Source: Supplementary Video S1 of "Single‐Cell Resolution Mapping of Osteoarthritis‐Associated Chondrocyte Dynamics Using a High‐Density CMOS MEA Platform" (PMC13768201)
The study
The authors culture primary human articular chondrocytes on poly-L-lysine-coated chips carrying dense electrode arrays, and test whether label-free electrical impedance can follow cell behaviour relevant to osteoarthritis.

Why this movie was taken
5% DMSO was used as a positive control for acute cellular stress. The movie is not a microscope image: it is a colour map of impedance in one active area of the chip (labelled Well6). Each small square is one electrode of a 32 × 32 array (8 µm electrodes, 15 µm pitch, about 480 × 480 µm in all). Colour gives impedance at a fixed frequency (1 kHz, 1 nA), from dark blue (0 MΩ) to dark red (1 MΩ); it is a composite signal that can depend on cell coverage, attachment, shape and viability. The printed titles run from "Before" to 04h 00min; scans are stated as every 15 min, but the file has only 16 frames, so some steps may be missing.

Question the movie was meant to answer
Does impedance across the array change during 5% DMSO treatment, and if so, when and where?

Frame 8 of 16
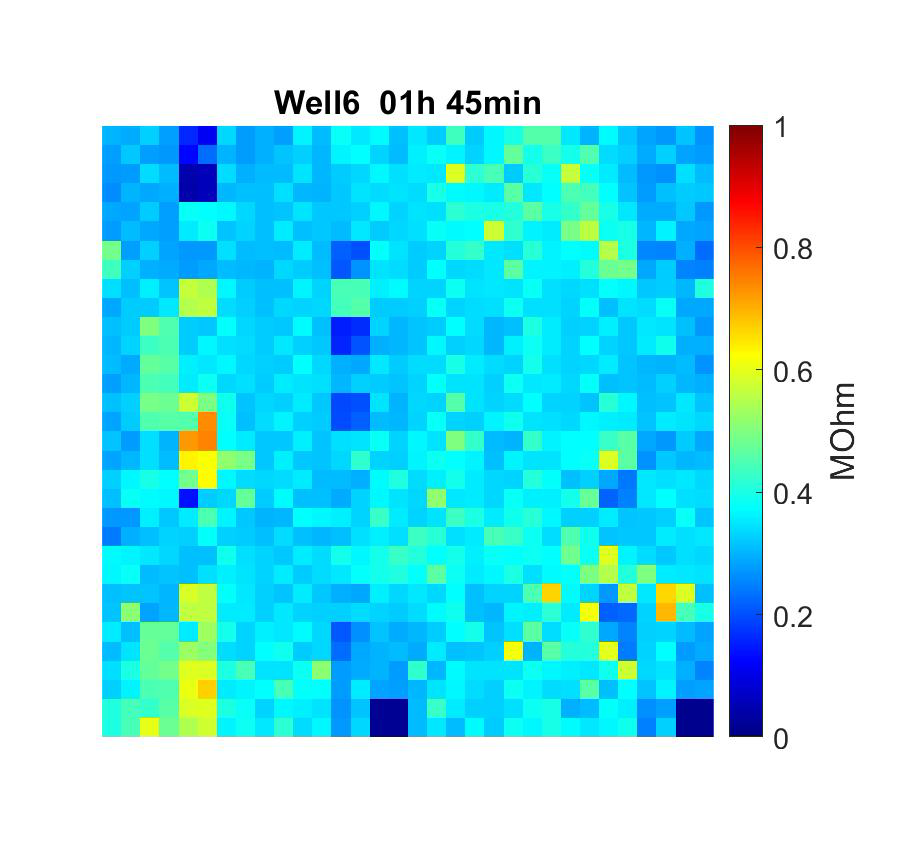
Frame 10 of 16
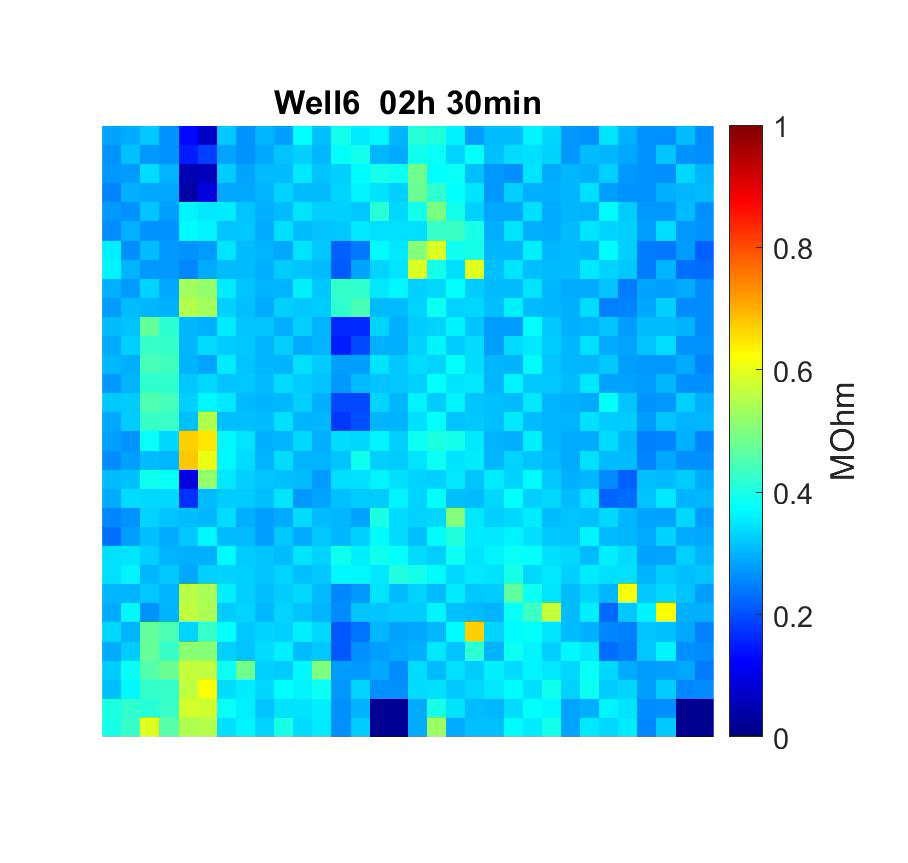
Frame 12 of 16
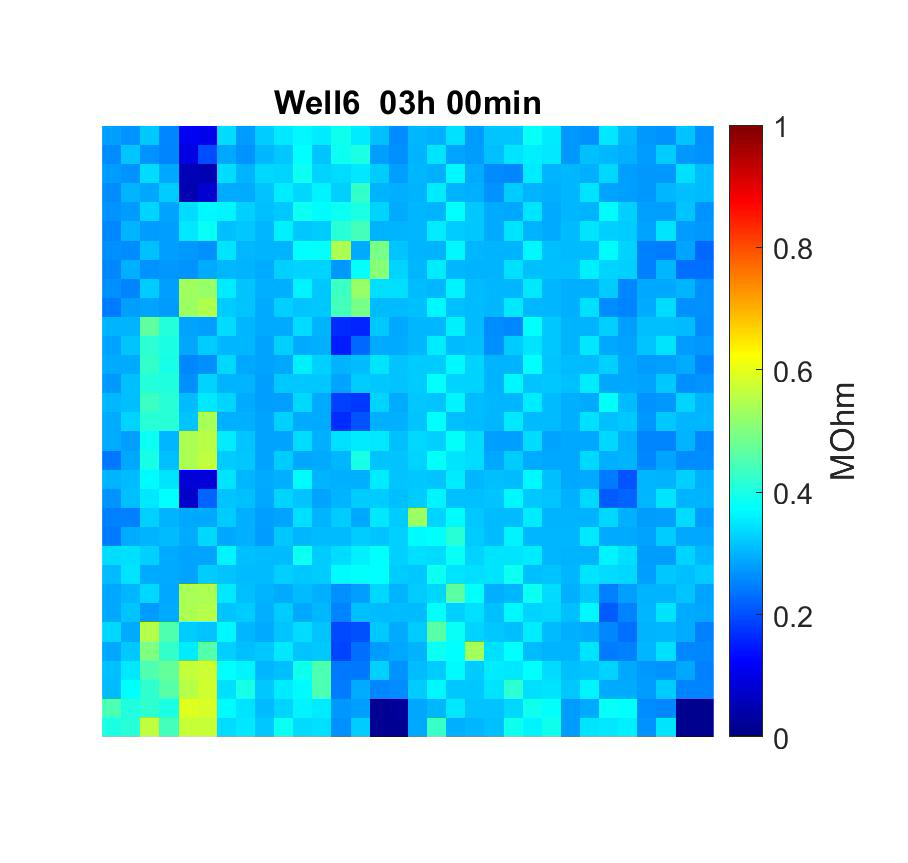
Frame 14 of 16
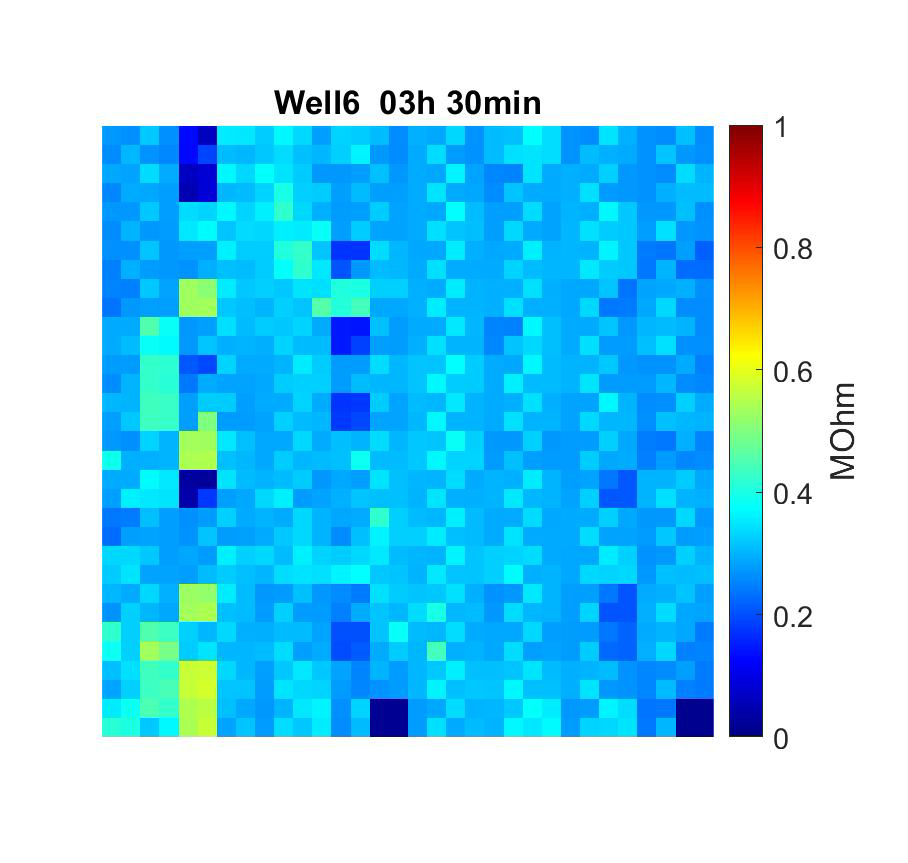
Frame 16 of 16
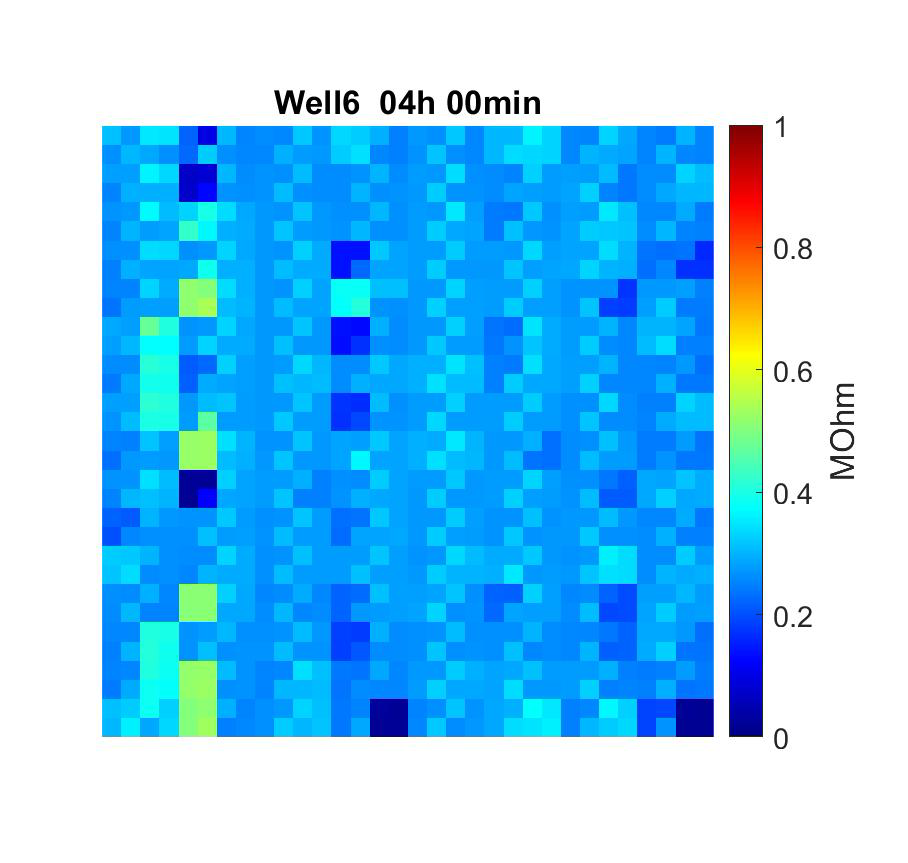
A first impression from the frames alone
In the upper left the moving signal is a pulse rather than a step: levels ahead of and behind the ridge are nearly alike, and the ridge fades as it travels. Seen: electrodes in the upper left read about 0.3 MΩ before the ridge arrives, rise to about 0.4 or more as it passes, and end near 0.25–0.3. Ridge peaks fall from about 0.6 to about 0.4 MΩ by the end. Inference: an intact, well-sealed sheet being uncovered should leave a large step from covered to bare. A pulse suggests that most electrical contact sits in a narrow thickened or rolled margin, running over cells that were already poorly sealed or over nearly bare chip. If material gathered in the margin the ridge might grow, so its fading suggests that the roll lifts, loosens or thins. The general late decline explains only a small part of the fading.

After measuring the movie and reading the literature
Later impedance ridge passes mostly as a pulse
In one well of cartilage cells stressed with DMSO, a ridge of high electrical impedance moved across the chip, and in its later part most electrodes in its path (51 to 59 of 70) rose briefly and then returned near their expected level, so the ridge passed like a bump more than like an edge uncovering the chip.

What is missing comes first. No picture of the cells could be opened, there is one well and no second movie, and two parts of the reader's argument did not hold up: the early ridge is not clearly a pulse, and loss of the whole ridge signal is not established.

The later pulse does hold. I turned colours into impedance for each electrode and followed the upper ridge leftward at about 120 um per hour. For electrodes crossed at or after 2.6 h, 51 to 59 of 70, depending on the control, rose above placebo level and by more than twice their lasting change. The typical rise was 0.08 MOhm and the typical lasting change -0.002 to 0.011. Some went the other way: 5 to 16 of 70 kept a drop of at least 0.02. Before 2.6 h only 19 to 29 of 48 qualified. The lower ridge, tested without choosing peaks, gave 22 of 36. Over all upper electrodes a small lasting drop, up to about 0.02, remains possible.

Peaks fade, from about 0.6 to 0.42 MOhm at the highest electrode, by more than the shared decline. But most of the corrected fall comes in one interval, and the summed signal falls in four of six reference choices and not in the other two. This gives no basis for saying that a roll lifts or thins.

The best explanation is a moving band of compacted or clustered cells. The paper says that cells detach and redistribute to the bottom left, and peeling fibroblast sheets contract and sometimes roll. Row-by-row brightness travels with the ridge in three of four intervals, but finer texture in only one of four, and two of five pattern shifts are best at zero. A change of state passing through stationary cells therefore remains a serious rival. A roll was not seen. The protocol treats cells at 70-80% confluence, so an intact sheet cannot be assumed.

Nor is the ground ahead shown to be bare. It reads about 0.31 MOhm, ground behind about 0.30, and blank chips in medium 0.21. A blank in 5% DMSO and time-lapse images of the margin would decide.

The paper calls this 'a wave of decreasing impedance' and plots whole-area values; the text read does not mention a rise and return. What is left as new is a modest correction, in one well, to how the later part of that wave is described.

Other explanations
1. A change of state passes through cells that stay put (rounding or clustering, then letting go): about 30%. For: cell death and detachment reported; weak texture transport (1 of 4 intervals); zero shift best in 2 of 5 intervals. Against: row brightness carried in 3 of 4 intervals; the paper describes redistribution.
2. Well-sealed sheet simply uncovered, large step: about 10%, mainly for the early part. For: early drops of 0.02 or more in 7-18 of 48 electrodes; columns 26-29 lost 0.08-0.09 MOhm relative to the common decline, though they began inside the ridge. Against: late step medians -0.002 to 0.011.
3. Medium, temperature or readout artefact: about 5%. For: whole-array drops at Before-0 h, 2:00-2:30 and 3:30-3:45, and fixed two-column blocks. Against: a tilted ridge crosses those blocks while rows 10-18 give a placebo pulse of 0.013.
4. Sampling explains peak fading: not exclusive with the above. The ridge is a few electrodes wide and scans are 15-30 min apart, so peaks can be missed; not tested by simulation.

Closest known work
Nearest: PMC13768201 (opened), the source: same wave, described as a decrease. New here is only that the later wave is mostly a rise-and-return at each electrode with little lasting step.
Nearest mechanism: PMC13274700 (opened): fibroblast sheets peel from an edge or corner and contract, about 10% roll or fold; optical, on PDMS, 5-25 min, no impedance or DMSO.
PMC8513687 (opened): CMOS impedance images of trypsin detachment of fibroblasts; passages read describe signal loss, no travelling pulse.
PMC11128629 (opened): CMOS adhesion-noise maps of drug-treated cells over 24-72 h; falling covered area, no ridge in passages read.
PMC6603149 (opened): 1 kHz impedance imaging on a CMOS chip with 16,384 electrodes at 15 um pitch; neuron growth, no detachment front in passages read.
PMC3724772 (not opened, search only): fibroblast layer contraction for cell sheets.

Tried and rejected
The earlier '58 of 58 electrodes, pulse exceeds step' (passages 2.6-3.5 h) was dropped as a test because a maximum is compared with averages; replaced by placebo thresholds and three controls over all 70 late electrodes. Post-passage reference alone suggested ridge area halves; rejected because the pre-passage reference does not. Ratios were noisy because of low-reading blocks. Peak-selected lower-ridge electrodes were replaced by a position-based set. Pattern registration gave mixed shifts. Duplicate frames: none, smallest mean difference 0.0077. Ten literature searches (source read separately) found no travelling impedance pulse; nine of these calls are searches.

